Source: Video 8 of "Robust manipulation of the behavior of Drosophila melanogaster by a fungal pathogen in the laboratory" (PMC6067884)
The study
The authors isolated this insect-killing fungus from wild Drosophila, set up infection of laboratory D. melanogaster, and describe the infection, the behaviour of dying flies, and how spores are made and spread from the dead fly (cadaver).

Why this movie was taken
It is part of the basic description of the fungus's spores. Cadavers forcibly eject spores called primary conidia; some miss a new host and land on other surfaces, such as the cadaver's own wing. Here the wing of a fly killed by the fungus is filmed (probably lab-infected wild-type CantonS; not stated for this movie). Single panel, greyscale, compound microscope, 20x; no fluorescent marker or stain is mentioned. One image per minute for 361 min at ambient temperature and humidity, played at 10 images per second; the file repeats each image about three times. The printed clock (10:30 to 16:30 h) is time since the light-dark transition (lights off). Scale bar 100 µm.

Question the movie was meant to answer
What, if anything, happens over several hours to primary conidia that have landed on the wing?

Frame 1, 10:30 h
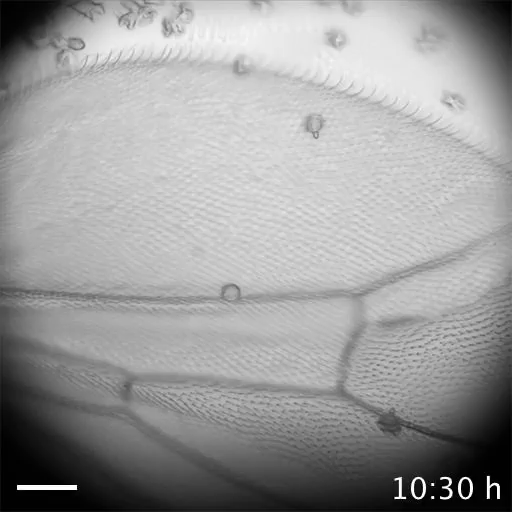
The system is a fungus dispersing from the fly it has killed. In *Entomophthora muscae*, conidiophores push out through the cadaver's abdominal membranes, build turgor and burst at the tip, each firing a multinucleate primary conidium coated in conidiophore cytoplasm that helps it stick. On a living fly the conidium can germinate through the cuticle. On the wrong surface, related work shows it can spend its reserves on a smaller secondary conidium, gaining another chance at a host.

The wing is a passive landing surface: two thin cuticle sheets stiffened by veins and covered with hairs, each built by one epithelial cell that died after the adult emerged. Any growth should therefore come from the spores. The movie asks whether stranded conidia stay inert, germinate or make new spores, and whether more arrive.

Ten and a half hours after lights off, few conidia have reached this part of the wing. One lies in the broad cell near the fringed margin, roughly 30 µm across with a short, narrow projection, either its papilla or an early outgrowth; one frame cannot decide. A darker body sits on a distal vein, probably another conidium, while a smooth ring on the long vein could be a spore or a droplet. Clustered, irregular bodies beyond the margin are probably discharged conidia too, some perhaps already spent or germinating.

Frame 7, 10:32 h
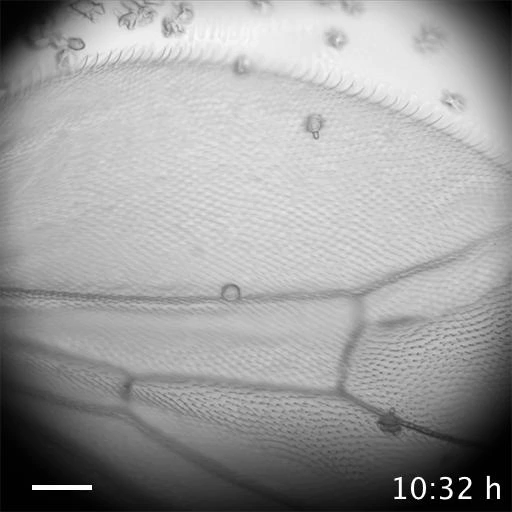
The stranded conidia show no visible growth over these two minutes, and no new conidium lands on this stretch of wing. The spore in the broad cell near the margin keeps its outline and its short projection. This does not mean it is dormant: fungal germ tubes typically lengthen by well under a micrometre per minute early on, so two minutes of growth would barely show at this scale. The projection could still be either a papilla or a slow outgrowth.

The smooth ring on the long vein also keeps its diameter of about 30 µm. A free water droplet that small would probably dry up within seconds in unsaturated room air, so its persistence weakly favours a spore or a less volatile droplet, perhaps of discharged cytoplasm. The lack of arrivals says little about whether the cadaver is still firing, because so short a window samples only a small target.

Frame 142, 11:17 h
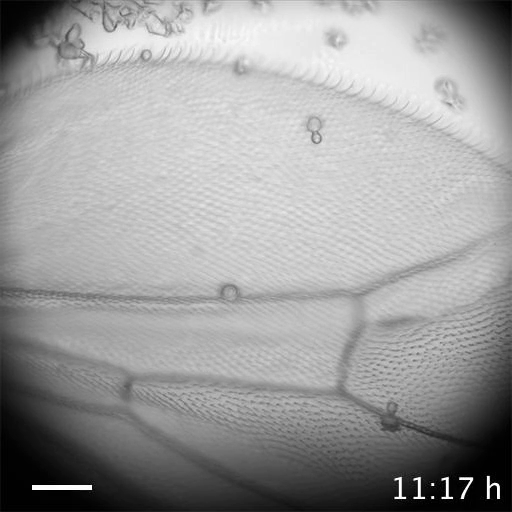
The stranded conidia are alive and appear to be building secondary conidia. In the broad cell near the margin, the conidium's projection was an outgrowth rather than just a papilla: its tip advances at roughly 0.4 µm per minute over the first ten minutes, then swells into a rounded bud about 16-17 µm wide on a narrow neck. The darker body on the distal vein is a conidium too, and is slightly ahead. It already carried a short outgrowth at 10:30, which rounds up by about 11:00 and reaches about 20 µm by 11:17.

A short outgrowth that balloons, rather than extending as a tube, suggests that turgor is expanding a softened tip while cytoplasm and nuclei move in from the parent. In this species the primary's cytoplasm is known to pass into the secondary conidium (PMC8588673), so with little food on dead cuticle the parent's reserves probably pay for it. Neither bud has been released.

New bodies also settle. Several the size of primary conidia join the cluster beyond the margin from 10:41, probably fired by the cadaver. A smaller round one, about 19 µm across, lands among the marginal hairs at 11:10; it could be a secondary conidium from a spore budding elsewhere. The ring on the long vein has not budded.

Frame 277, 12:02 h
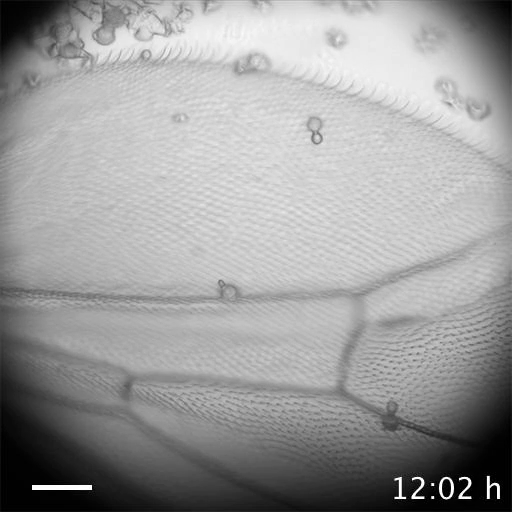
The conidium on the long vein now germinates, which settles the earlier doubt: the smooth ring is a living spore, not a droplet. Its wall begins to protrude at about 11:37, and by 12:02 it bears a narrow outgrowth roughly 15-20 µm long. It had been in place since at least 10:30, so stranded spores respond at different times, perhaps because they differ in age, reserves or local moisture. Whether this tip will balloon into a spore is not yet clear.

The two earlier buds stay attached. The one in the broad cell enlarges only slightly, to about 18 µm, so most of its swelling is over and it is probably maturing before release.

Discharge continues, and one arrival starts a useful clock. At 11:19 a large conidium lands among the marginal hairs, beside an older body and inside a broad coat, probably the cytoplasm fired with it. More bodies join the cluster. A smaller one, about 22 µm across, lands in the broad cell at 11:18 and then slumps, by about 11:50, to a flattened remnant without budding. It may be a small conidium losing water and collapsing, or a droplet of discharged cytoplasm drying out.

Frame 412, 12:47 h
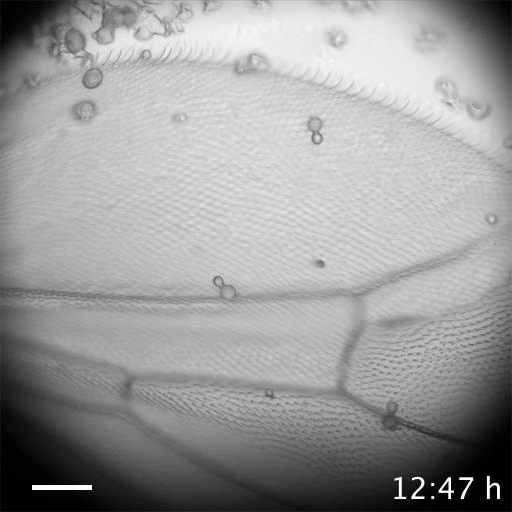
The conidium on the long vein now follows the other two. Its narrow outgrowth stops lengthening and rounds up at the tip, widening from about 11 µm at 12:13 to 17 µm by 12:47 on a short neck, while the parent shrinks slightly, as expected if it pays for the bud or loses water. All three of these stranded conidia have therefore switched from brief tip growth to ballooning, which suggests a shared secondary-spore program started at different times. The two older buds stay attached and barely change, as expected if they are maturing.

Discharge continues in two size classes. Two bodies the size of primary conidia land just inside the margin at 12:30 and 12:31, and two more join the cluster at 12:26 and 12:29; arriving so close together, they probably came from the cadaver. The first of the pair has a blurred halo, perhaps its cytoplasmic coat or simply defocus.

Smaller bodies, about 17-20 µm on landing, settle farther in at 12:10, 12:13 and 12:45. The first two shrink to about 13 µm within 20-35 minutes without budding, so they lose water quickly. Their bud-like size hints at secondary conidia fired from elsewhere, but they could be cytoplasm droplets.

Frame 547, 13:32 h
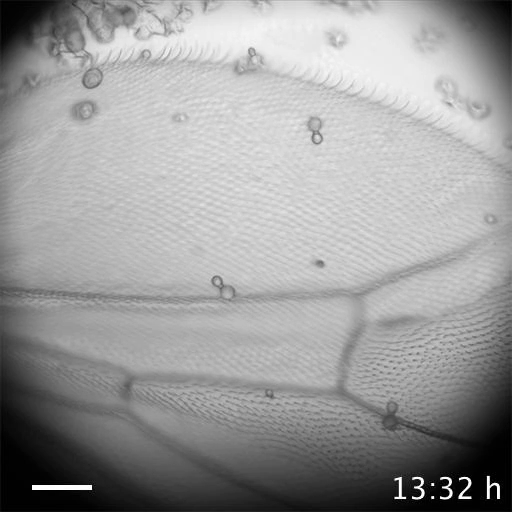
A fourth conidium, the one that landed among the marginal hairs at 11:19, probably joins the secondary-spore program. A dark cap appears on its outer side at about 12:52-12:57, becomes a clear knob by 13:17, and by 13:32 is rounded, roughly 12 µm across on a narrow stalk. The cap gives the first landing-to-outgrowth delay visible here, roughly 95 minutes, time in which the spore probably reorganises its cytoplasm and softens its wall locally. If the knob is a bud, as its similarity to the earlier three suggests, budding does not depend on a particular part of the wing.

The long-vein bud fills out only slightly, to about 18 µm, and like the two older ones stays attached. The oldest has now held nearly the same size for well over an hour, so swelling is much shorter than what follows. That pause probably covers building the wall that separates the spores and preparing the discharge mechanism, neither of which is visible here.

No new body clearly settles on the wing blade, but several join the cluster beyond the margin between 12:54 and 13:14, so discharge goes on. The small bodies that landed earlier have not grown; the most distal one slowly loses its crisp ring, resembling the earlier collapses. The two large conidia that landed at 12:30-12:31 have not budded.

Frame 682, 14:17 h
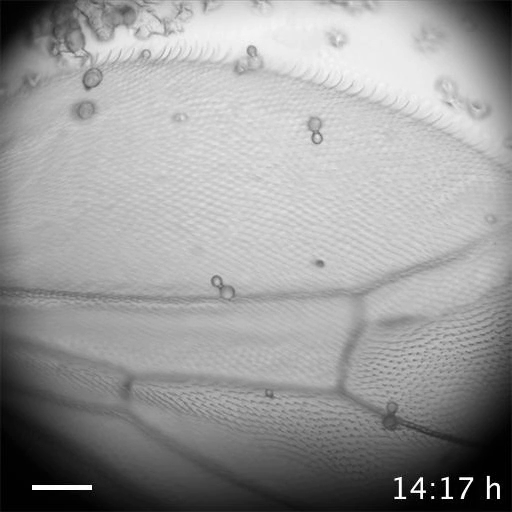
The fourth conidium, among the marginal hairs, has committed to making a secondary conidium: its knob balloons from about 12 to 18 µm while staying on a narrow neck. This strengthens the earlier reading that it was a bud.

One of the two large conidia just inside the margin, the one that landed at 12:31, now probably germinates too. Its wall darkens and bulges on the side toward the wing centre from about 14:03-14:07, and a small knob is clear by 14:17. If this is a germ tip, its delay of roughly 95 minutes after landing closely matches that of the marginal spore, so preparation for outgrowth may take a fairly fixed time once a spore is competent. It is slightly faster than the 2-24 h reported for germination in this species (PMC8588673). Its neighbour has not budded, but its bright centre and halo give way to a more even disc, perhaps as its cytoplasmic coat dries or spreads.

The three older buds stay attached at nearly constant size, the oldest now for about three hours, so maturation is long. No large body lands anywhere in view, suggesting that local discharge has slowed.

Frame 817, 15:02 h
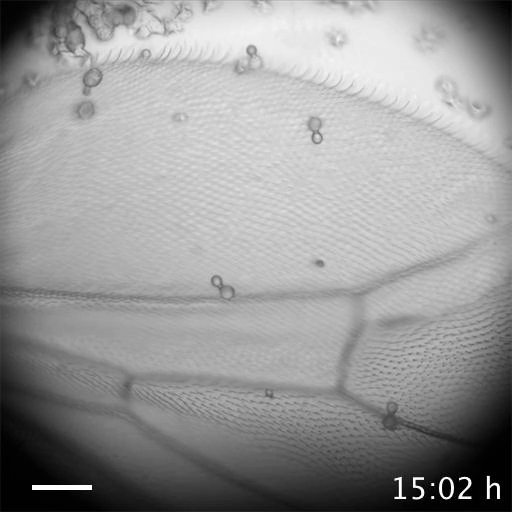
The large conidium just inside the margin is now clearly germinating. Its dark knob lengthens gradually into an outgrowth reaching about 15 µm from the spore, with a rounded tip roughly 10-13 µm wide by 15:02. This confirms the tentative germ tip of the last note and makes it the fifth conidium to follow the same course. The rounding suggests that its tip is switching from elongation to ballooning, though it has not yet reached the size of the older buds.

Its neighbour, which landed within a minute or so of it on nearly the same patch of cuticle, still shows no outgrowth. Local conditions alone therefore probably do not set the timing; age at discharge, reserves or viability may differ.

The marginal-hair bud fills out slightly, to about 20 µm; the other three older buds do not visibly grow, and none leaves, the first having been rounded for almost four hours. They may simply still be maturing: most secondary conidia of this species leave about 4 h after the primary is discharged, and some only after 9-10 h (PMC8588673). Dry air is a weaker explanation, because sporulation has been reported across a wide humidity range, although germination needs near saturation (PMC8588673). Their parents remain rounded, so they have not collapsed. No new conidium clearly lands on the blade.

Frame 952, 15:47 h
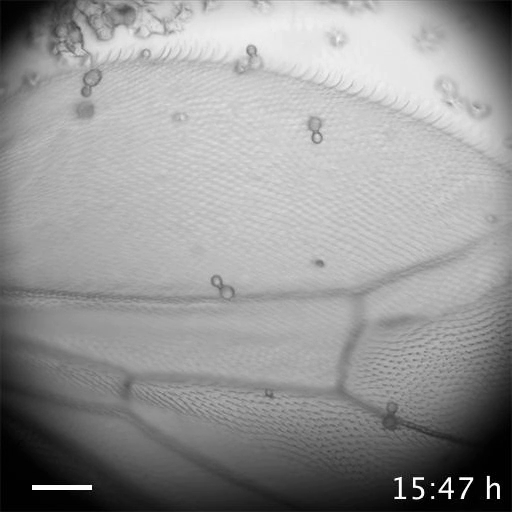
The fifth conidium, just inside the margin, completes the switch from tip growth to ballooning. Its bud swells gradually from about 10-13 to 18-19 µm on a narrow neck, matching the size at which the older buds largely stopped. Because this spore landed at 12:31, it gives a visible timetable: roughly 95 minutes to outgrowth and about three hours to a well-rounded bud. The parent stays rounded but shrinks from about 32 to 28 µm across. If both are roughly spherical, it has given up about a third of its volume, more than the bud's fifth, so it is probably losing water as well as exporting contents. The long-vein parent has shrunk too, from about 32 to 25 µm.

Its neighbour still does not bud, and it narrows to a blurred, even disc of about 29 µm, halo included. It is probably losing water and may be dying, although a slow loss of focus across the field contributes to the blur. A large conidium in the cluster beyond the margin, which landed at 12:29, also shrinks and wrinkles with no bud visible, so drying may be claiming some spores.

The four older buds remain attached without visible growth, the first now for over four and a half hours, and no new conidium clearly lands on the blade. Release thus remains the unseen step.

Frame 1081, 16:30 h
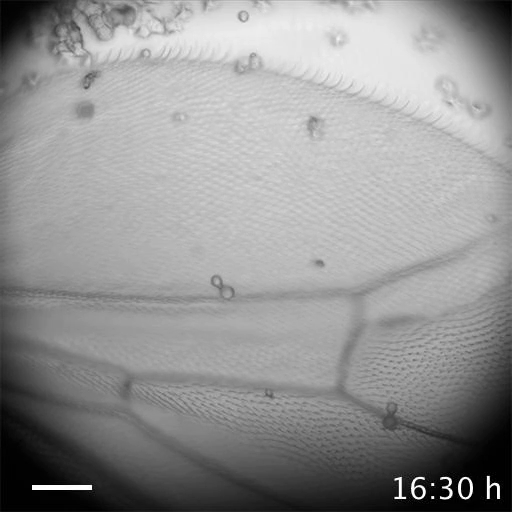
The stranded conidia now show two opposite endings. One almost certainly fires its secondary conidium: the spore among the marginal hairs still holds its bud at 16:27, and one minute later the bud is gone and a round body about 18 µm wide lies roughly 60 µm away, outward along the bud's axis. A spore arriving from elsewhere in that same minute is unlikely. The parent keeps a rounded outline and a short knob where the bud sat, which shrinks over the next two minutes. This fits papillar eversion, the popping-out of a bulged wall by which secondary conidia of this species are known to be fired (PMC8588673). Launch comes about 5.2 hours after landing.

The oldest budding conidium, in the broad cell, instead collapses. At 15:51 parent and bud buckle together within a minute; the bud stays in place on its neck and then shrivels, so it is not launched. The fifth, just inside the margin, crumples at 16:15 into a dark remnant that includes the neck. Its bud has shrivelled or been lost, and no new body lands anywhere in view, so collapse is likelier than discharge. Sudden loss of turgor, through drying or a burst wall, could explain both.

The two vein buds stay attached although both began before the one that fired, so bud age alone does not set release. Missing the fly thus need not end a conidium's journey, but some never complete it.

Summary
*E. muscae* conidia that miss a living fly can turn their own reserves into a new, smaller spore. Five of the six large conidia followed clearly on this dead wing did so, each at its own time. A spore pushes out a short outgrowth, then stops lengthening and balloons at the tip into a bud of about 18-20 µm on a narrow neck, probably driven by turgor as cytoplasm moves in; at least the long-vein and inside-margin parents shrink meanwhile. Buds were evident on the broad-cell and distal-vein spores by 11:17, on the long-vein spore by 12:47, on the marginal-hair spore by 13:32 and on a spore just inside the margin by 15:47. Two of these were seen to land, at 11:19 (marginal hairs) and 12:31 (inside margin), and both began an outgrowth about 95 minutes later. The marginal-hair bud was launched at 16:28, about 5.2 hours after its parent landed. The broad-cell spore (15:51) and the inside-margin spore (16:15) instead collapsed. Both vein buds stayed attached, and a neighbour of the fifth spore never budded. New bodies kept landing until about 13:15, then arrivals nearly stopped.

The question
Primary conidia stranded on the wing do not simply stay inert: most of those followed form one smaller bud, a secondary conidium. The movie answers this part clearly: 10:30 and 11:17 show the first buds swelling, 13:32 the long-vein and marginal-hair buds, and 15:02 the outgrowth on the later arrival. It also shows that a bud can be fired, once. Between 16:27 and 16:28 the marginal bud disappears, a round body of about 18 µm appears roughly 60 µm outward along its axis, and the parent keeps a small knob. This fits papillar eversion, the known launch mechanism of secondary conidia in this species (PMC8588673), though no flight was caught at one image per minute. Two other budding spores collapsed with no landing seen anywhere in view. Infectivity was not tested.

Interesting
1. Bud age does not predict release. The marginal bud, begun at about 12:55, left while the distal-vein bud, begun before 10:30, and the long-vein bud, begun at about 11:37, stayed. Local moisture or parental turgor may gate discharge, or the vein buds may have failed; launches as late as 9-10 h have been reported (PMC8588673), so they may only be slow. With a single launch, confidence is moderate; film many more at controlled humidities.

2. Launch and collapse look different. The parent that fired kept a rounded outline and a short knob, whereas the broad-cell parent buckled together with its bud, which stayed in place and shrivelled. The inside-margin spore crumpled in a similar way. Collapse may be death by drying or a burst wall rather than a sign of discharge. Confidence is good for the broad cell and moderate for the other, whose bud cannot be traced. High-speed imaging with viability dyes at set humidities would separate these.

3. Small bodies that landed by 12:47, about 17-22 µm across on arrival, match the launched spore in size but showed no outgrowth by 16:30. Those on the blade shrank or flattened, while one among the marginal hairs stayed round. If they are secondary conidia, smaller reserves or faster water loss may prevent another round on dry cuticle; if they are cytoplasm droplets, no growth is expected. Confidence is low. Nuclear staining would identify them, and spores collected by size could be followed on wings, agar and live flies.

